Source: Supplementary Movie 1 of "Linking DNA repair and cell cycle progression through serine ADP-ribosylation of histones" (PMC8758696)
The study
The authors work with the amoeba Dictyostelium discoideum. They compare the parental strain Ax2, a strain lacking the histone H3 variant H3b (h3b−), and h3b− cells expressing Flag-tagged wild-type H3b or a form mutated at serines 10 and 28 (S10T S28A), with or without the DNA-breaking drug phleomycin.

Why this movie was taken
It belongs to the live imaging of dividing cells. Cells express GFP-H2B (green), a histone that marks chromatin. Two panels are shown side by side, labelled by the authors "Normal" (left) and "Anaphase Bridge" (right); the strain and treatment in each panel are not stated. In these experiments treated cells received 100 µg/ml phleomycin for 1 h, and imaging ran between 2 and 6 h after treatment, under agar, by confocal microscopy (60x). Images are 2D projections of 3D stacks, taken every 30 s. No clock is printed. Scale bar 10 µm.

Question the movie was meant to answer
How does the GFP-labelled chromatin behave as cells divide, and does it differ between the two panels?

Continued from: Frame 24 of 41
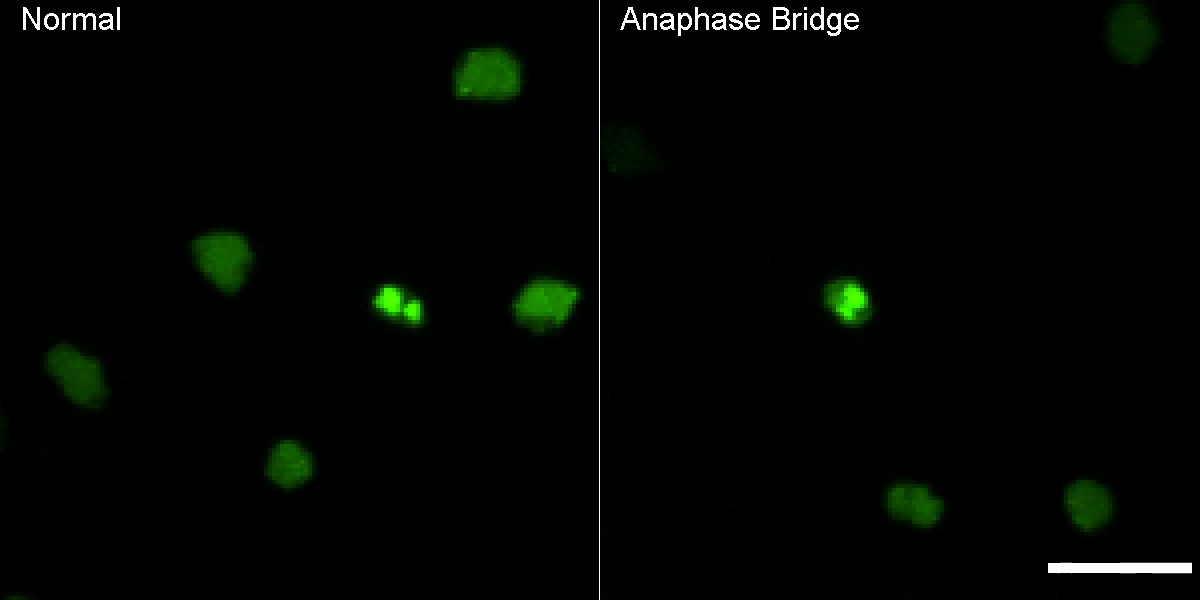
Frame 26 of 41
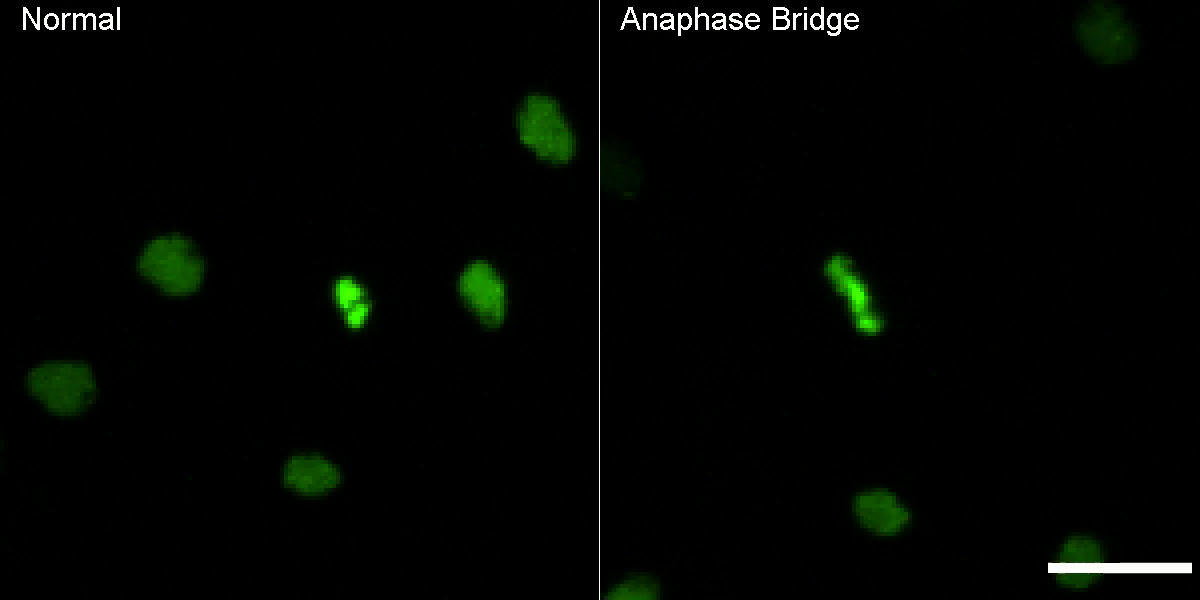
The chromosomes in the "Anaphase Bridge" cell have very probably entered anaphase. Within 30 s the compact GFP-H2B cluster stretches from about 3 µm to a bent rod of 5-5.5 µm, and by the next frame it is straighter and about 6.5 µm long. An elongating spindle pulling the two ends apart would explain this sudden, directional change after about 6.5 min of condensed chromosomes, and the dim rim is largely lost as the chromatin spreads along that axis. Bright chromatin still fills the middle, so the sets are not cleanly parting. Lagging arms, entangled sisters or a misjoined chromosome could hold it there; this is a candidate bridge, and persistence will distinguish it from slow early separation.

The "Normal" bodies stay only 1.7-1.9 µm apart and now touch again, closer in size. My suggestion of anaphase there was therefore premature: late prometaphase or metaphase seen obliquely is likelier, though a stalled early separation remains possible.

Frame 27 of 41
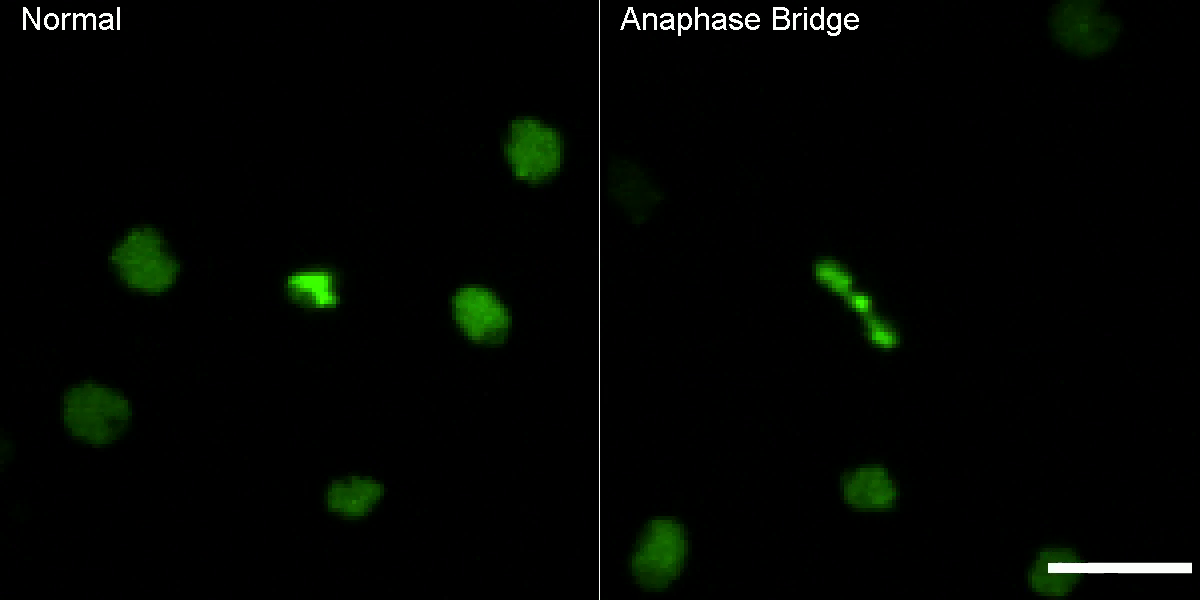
The "Anaphase Bridge" cell is now pulling its sister chromatids apart with chromatin still strung between them. The GFP-H2B rod lengthens from about 6.5 to 8 µm in 30 s and resolves into two end masses, with centres roughly 5 µm apart, joined through a bright central bead by narrow necks. The link has persisted while the sets moved apart, the test set earlier, so this is probably a true bridge. Spindle elongation is likely stretching chromatin that cannot let go. The bead could be a lagging chromosome or fragment, or a tangled or misjoined region bunched midway. Late-resolving arms remain possible, and the image cannot show whether DNA is continuous through the necks.

The "Normal" chromosomes rejoin as one bent mass beside a dim rim, which argues further against my earlier anaphase suggestion there and favours late prometaphase or metaphase. This nucleus moves nearly 3 µm, so its cell or the field is still shifting.

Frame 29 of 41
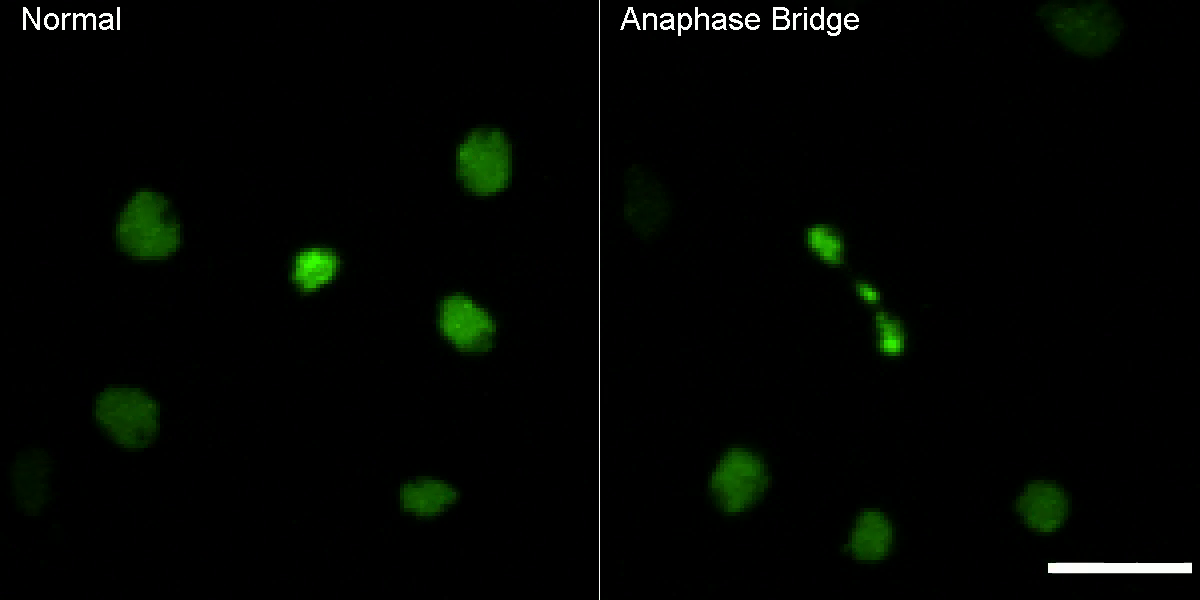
The bridged chromatin is thinning mainly on one side as the sister sets move farther apart. The end masses go from about 5 to 7 µm apart in the first 30 s, then to about 8 µm, so separation is probably slowing, although tilt could hide some movement. The central GFP-H2B bead starts midway. It then keeps the same distance of about 3.4 µm from one sister, joined to it by a short extension, while its distance from the other grows from about 3.6 to 4.7 µm and that link fades to a barely visible thread. The bead does not spring back toward the nearer sister, so the far tether is more likely stretching under spindle tension than broken. A lagging chromosome or fragment held by one pole remains possible.

The "Normal" chromosomes go from a bright crescent to a rounder, dimmer, grainier mass about 3 µm across without separating. A metaphase array turning from edge-on to face-on would look like this; slight decondensation is less likely this early.

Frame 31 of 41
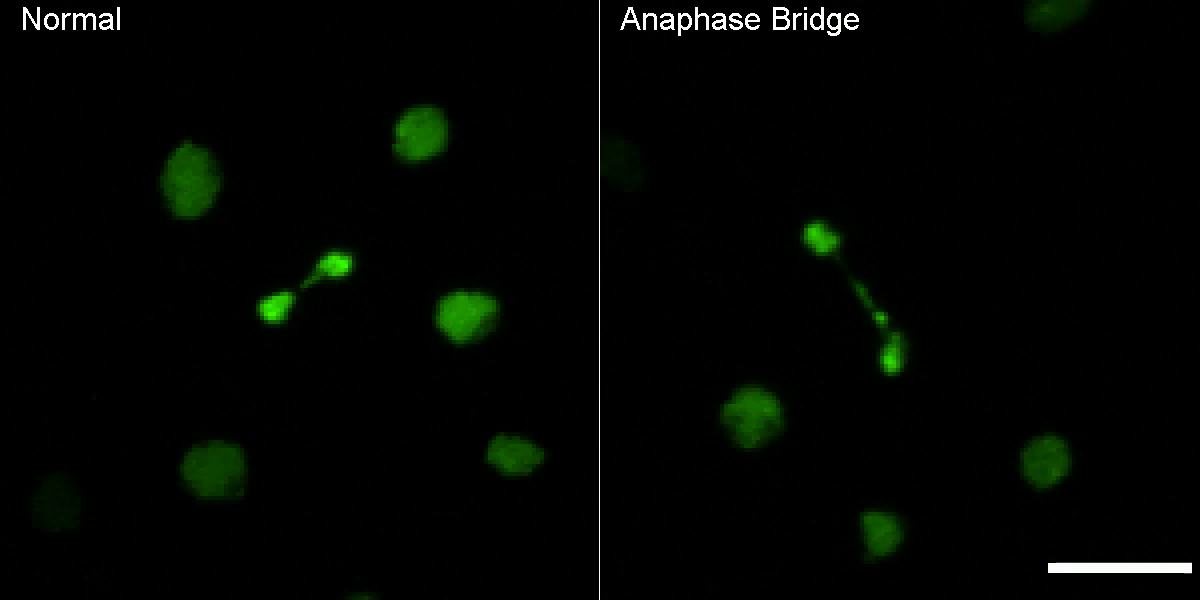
The "Normal" cell has now entered anaphase. Within 30 s its rounded chromosome mass becomes two similar-sized GFP-H2B bodies about 3 µm apart, joined by a neck, and by the next frame they are about 5.2 µm apart, confirming that the preceding state was pre-anaphase. Spindle forces are probably dragging the sisters apart with chromosome arms trailing: one set carries a thin tail that nearly reaches the other, with a faint gap. At a similar separation, the "Anaphase Bridge" cell still had a bright bead between its sets, so its link held more chromatin, although a brief thread evidently occurs in the "Normal" division too.

In the bridged cell, the sisters move from about 8 to nearly 10 µm apart, and the bead is drawn out into a streak with a bright knot near one sister. A fine thread still reaches the farther sister. Persistent chromatin being stretched by the spindle fits best: bead and streak together still carry roughly a sixth of this division's GFP-H2B signal.

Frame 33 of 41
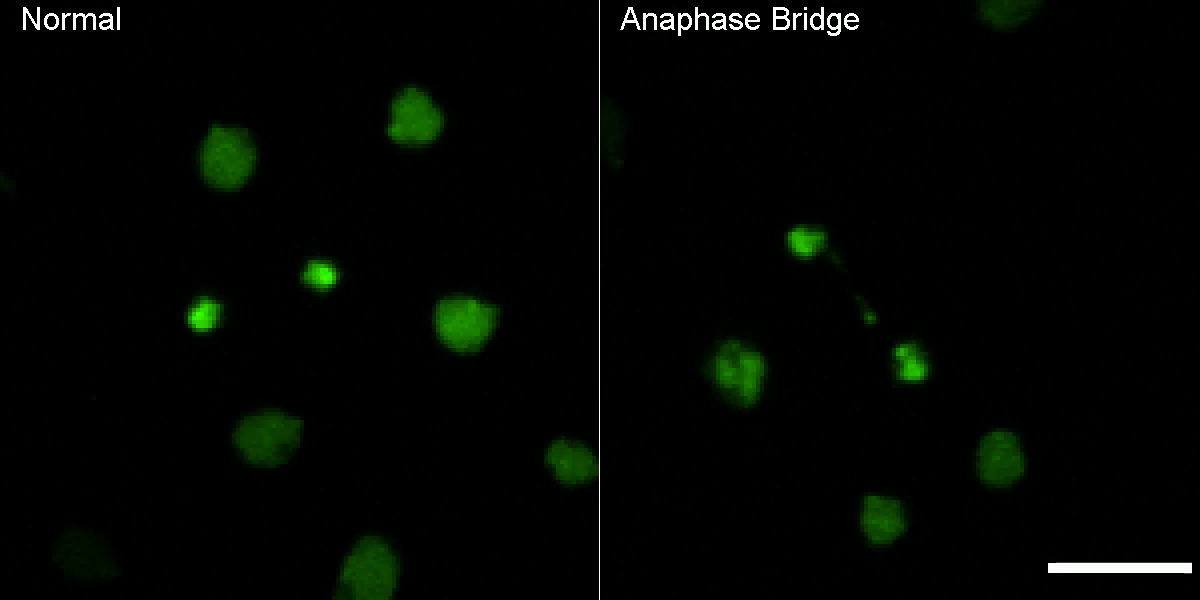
The "Normal" sisters have now parted cleanly. The thin tail draws back into its set within 30 s, so those arms were probably only slow to resolve, and the two compact GFP-H2B bodies move from about 5.2 to 6.5 and then 8.5 µm apart, presumably on an elongating spindle.

In the "Anaphase Bridge" cell most of the bridge chromatin now returns to one sister, while the sisters move more slowly, from nearly 10 to 11.5 µm apart. First the link thins between the bright bead and the outer streak. In the next 30 s the bead runs into the nearer sister, leaving a bump on it, and that sister's GFP-H2B signal rises by about a fifth. The outer streak shortens into a small bead with a faint tail, some 4 µm from that sister, and the other sister keeps a short stub. Spindle tension rupturing or thinning the link between bead and streak would fit, with the bead then recoiling, but DNA too fine to detect may still connect the pieces. If the outer remnant rejoins neither nucleus, chromatin could be lost or shared unequally.

A neighbouring nucleus there now shows branched clumps, resembling early prophase.

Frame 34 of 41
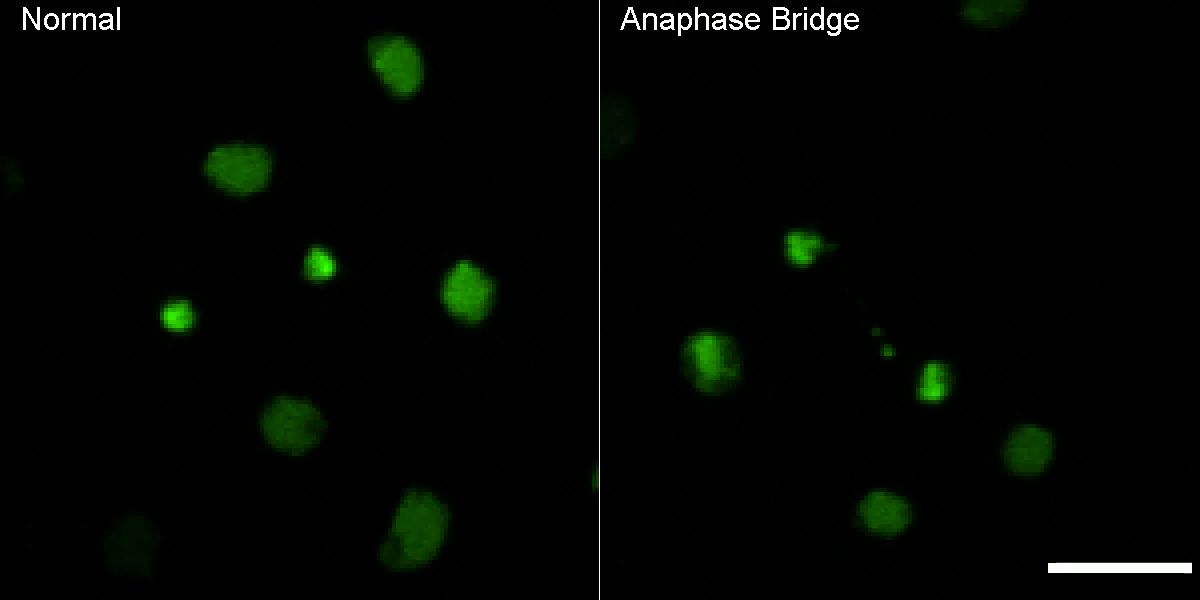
The "Anaphase Bridge" cell is losing what remains of its tether as the sisters move about 1.8 µm farther apart, to roughly 13 µm. The outer remnant resolves into two small GFP-H2B beads, which shift more than 2 µm in step with the nearer sister, staying about 4 µm behind it while the gap to the other sister widens. Undetectably thin DNA probably still links them to that sister, although flow or shared cell movement could carry them too. The bump on that sister has blended in, and the two sisters now hold nearly equal signal, with only about 5% of the total left in the beads, so most of the bridge chromatin has been recovered. A barely visible line still runs toward the other sister's stub, so complete rupture is not established.

The "Normal" sisters separate about 2 µm, to 10.5 µm, as compact bodies with nothing between them. The similar speed suggests the bridge no longer holds its sisters back much. Spindle elongation or daughters crawling apart could drive both.

The clumped neighbour in the bridge panel now has a brighter core inside a dim rim, strengthening the prophase reading.

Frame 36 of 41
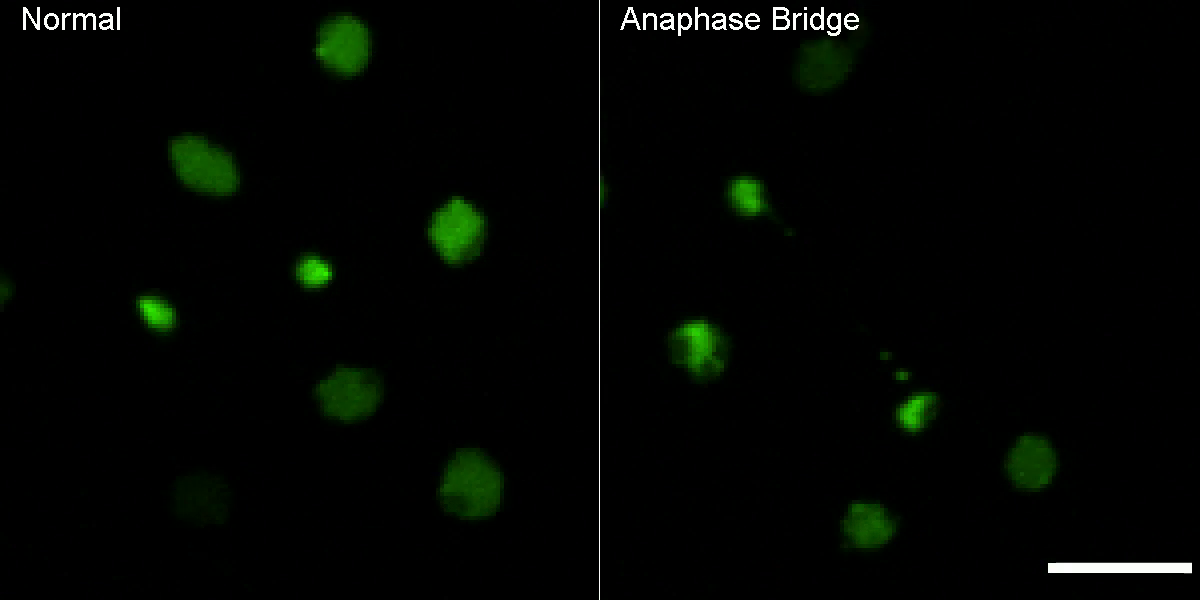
The "Anaphase Bridge" sisters are now probably being carried apart by daughter cells crawling away, beyond what spindle elongation alone would be expected to achieve. Their separation grows from about 13 to 15.5 and then 19 µm, and the sister with the stub does most of the moving. The "Normal" sisters move only from about 10.5 to just over 11 µm, nearly all in the first 30 s, so spindle elongation may be ending there. Cell outlines are unlabelled, so cytokinesis remains unconfirmed.

The bridge remnant is divided unequally. The two beads follow the nearer sister, the closer one lying about 2.7 µm behind it rather than 4 µm, while the gap to the other sister's tail widens to about 11 µm. That tail lengthens and swings into line with the beads, ending in a faint speck, as a tensed or trailing thread would. The main tether has probably failed, but undetectably thin DNA could persist.

The neighbouring nucleus keeps branched GFP-H2B clumps within a dim rim, consistent with prophase or prometaphase.

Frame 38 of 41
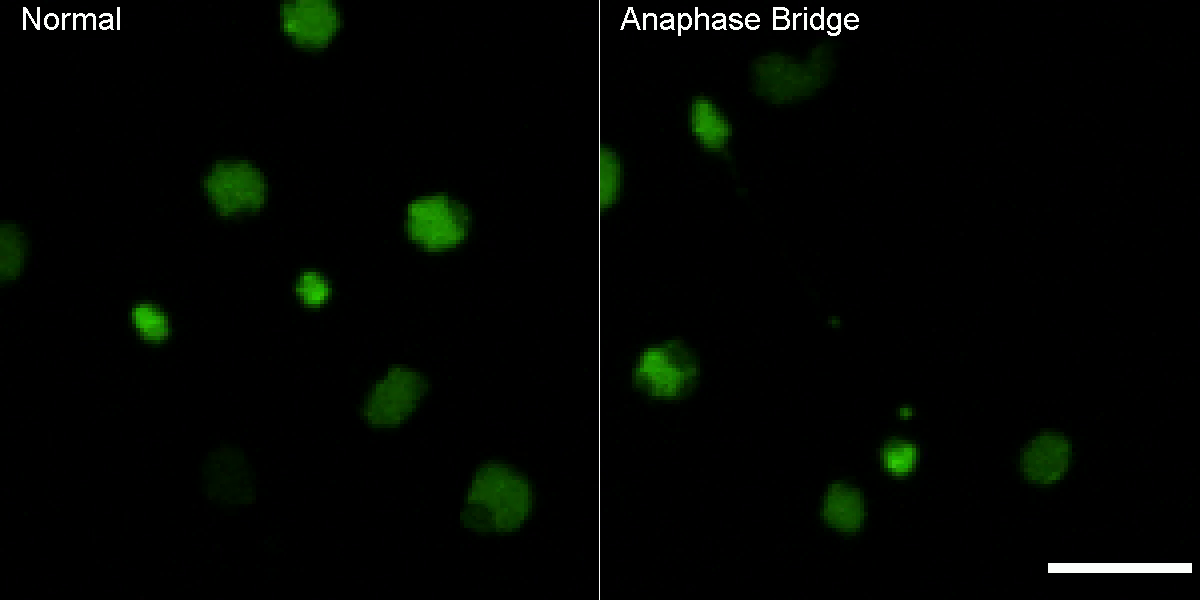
The "Anaphase Bridge" daughters are now splitting the remnant between them, and the last weak point appears to lie between the two GFP-H2B beads. The beads part from under 2 µm to about 6 and then 8 µm. The nearer one stays roughly 3-4 µm from its sister, while the other moves about 4 µm toward the opposite sister and keeps some 14-16 µm behind it. A barely visible thread runs from that bead toward the sister's tail. This corrects my reading that both beads belong with one sister and that the wide gap marked the failed tether: very thin chromatin probably still spanned that gap. A thread too fine to detect could still link the beads.

The sisters reach about 27 µm apart, most likely because the daughters are crawling away, and the leading nucleus is drawn out roughly along its tail, as tension would do. The "Normal" sisters hold near 11.5 µm with nothing between them, so their separation has stalled. The neighbouring nucleus keeps its branched clumps without separating.

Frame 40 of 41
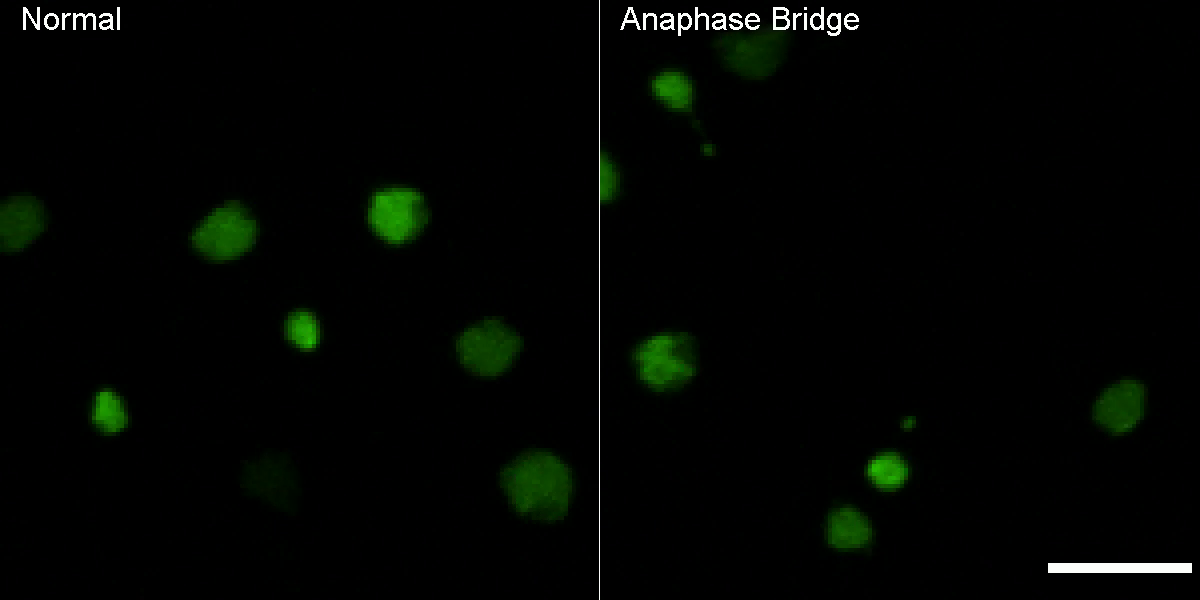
The last link between the "Anaphase Bridge" daughters has probably snapped, and the chromatin on the far side has recoiled toward its nucleus. For the first 30 s the outer GFP-H2B bead still lies about 15 µm behind its sister; in the next 30 s a bead appears only about 5 µm away, nothing remains at the old place, and it carries about twice the signal. A released thread gathering into the bead, with a jump of some 12 µm, would explain this. The gap between beads opens from about 8 to 10.5 and then 23 µm. No chromatin is detectable in that gap, so what anchored the thread is inferred: very fine DNA or the membrane tether between the daughters, perhaps cut by abscission. The other bead stays about 2.7-3.7 µm from its own nucleus without recoiling. Neither has rejoined, and each could still form a micronucleus-like body or be lost.

The "Normal" sisters go from about 11.5 to 14.5 µm apart, still unlinked, so the earlier stall was only a pause; the daughters are probably crawling apart. Their chromatin grows broader and less intense, as at the start of decondensation.

The clumped neighbour in the bridge panel loses its bright core and looks more even again without dividing. Its chromosomes may have loosened instead of proceeding into mitosis, though a change in orientation could contribute.

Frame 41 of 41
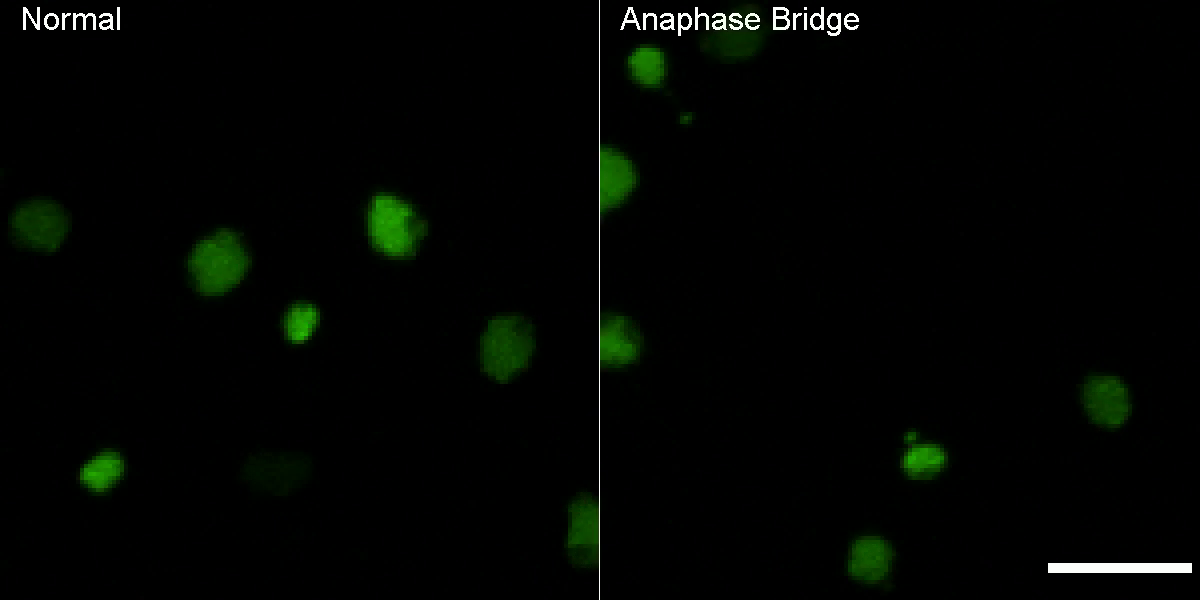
The "Anaphase Bridge" daughters are carrying the two bridge remnants away separately, which supports the link between the beads having failed. The sisters go from about 30 to 33 µm apart and the gap between beads from 23 to 27 µm, now at crawling speed with no second recoil. The upper bead moves about 2.5 µm in step with its nucleus, staying roughly 4.5 µm behind, so a thin thread or shared cytoplasm probably still carries it. The lower bead closes from about 3.7 to 1.8 µm from its nucleus and nearly touches it. It may be rejoining or settling alongside as a micronucleus-like body, though overlap in the projection is possible.

The "Normal" sisters reach about 17 µm apart without remnants, mostly through one daughter moving, and both remain broader and dimmer at their peak than in anaphase, so they are probably decondensing. Their trailing tail cleared within a minute, whereas the bridge persisted for roughly 7 min; the unstated strain and treatment leave the cause open. The formerly clumped neighbour leaves the field partly cropped, its chromatin still lower in contrast than at its peak and with no sign of separation.

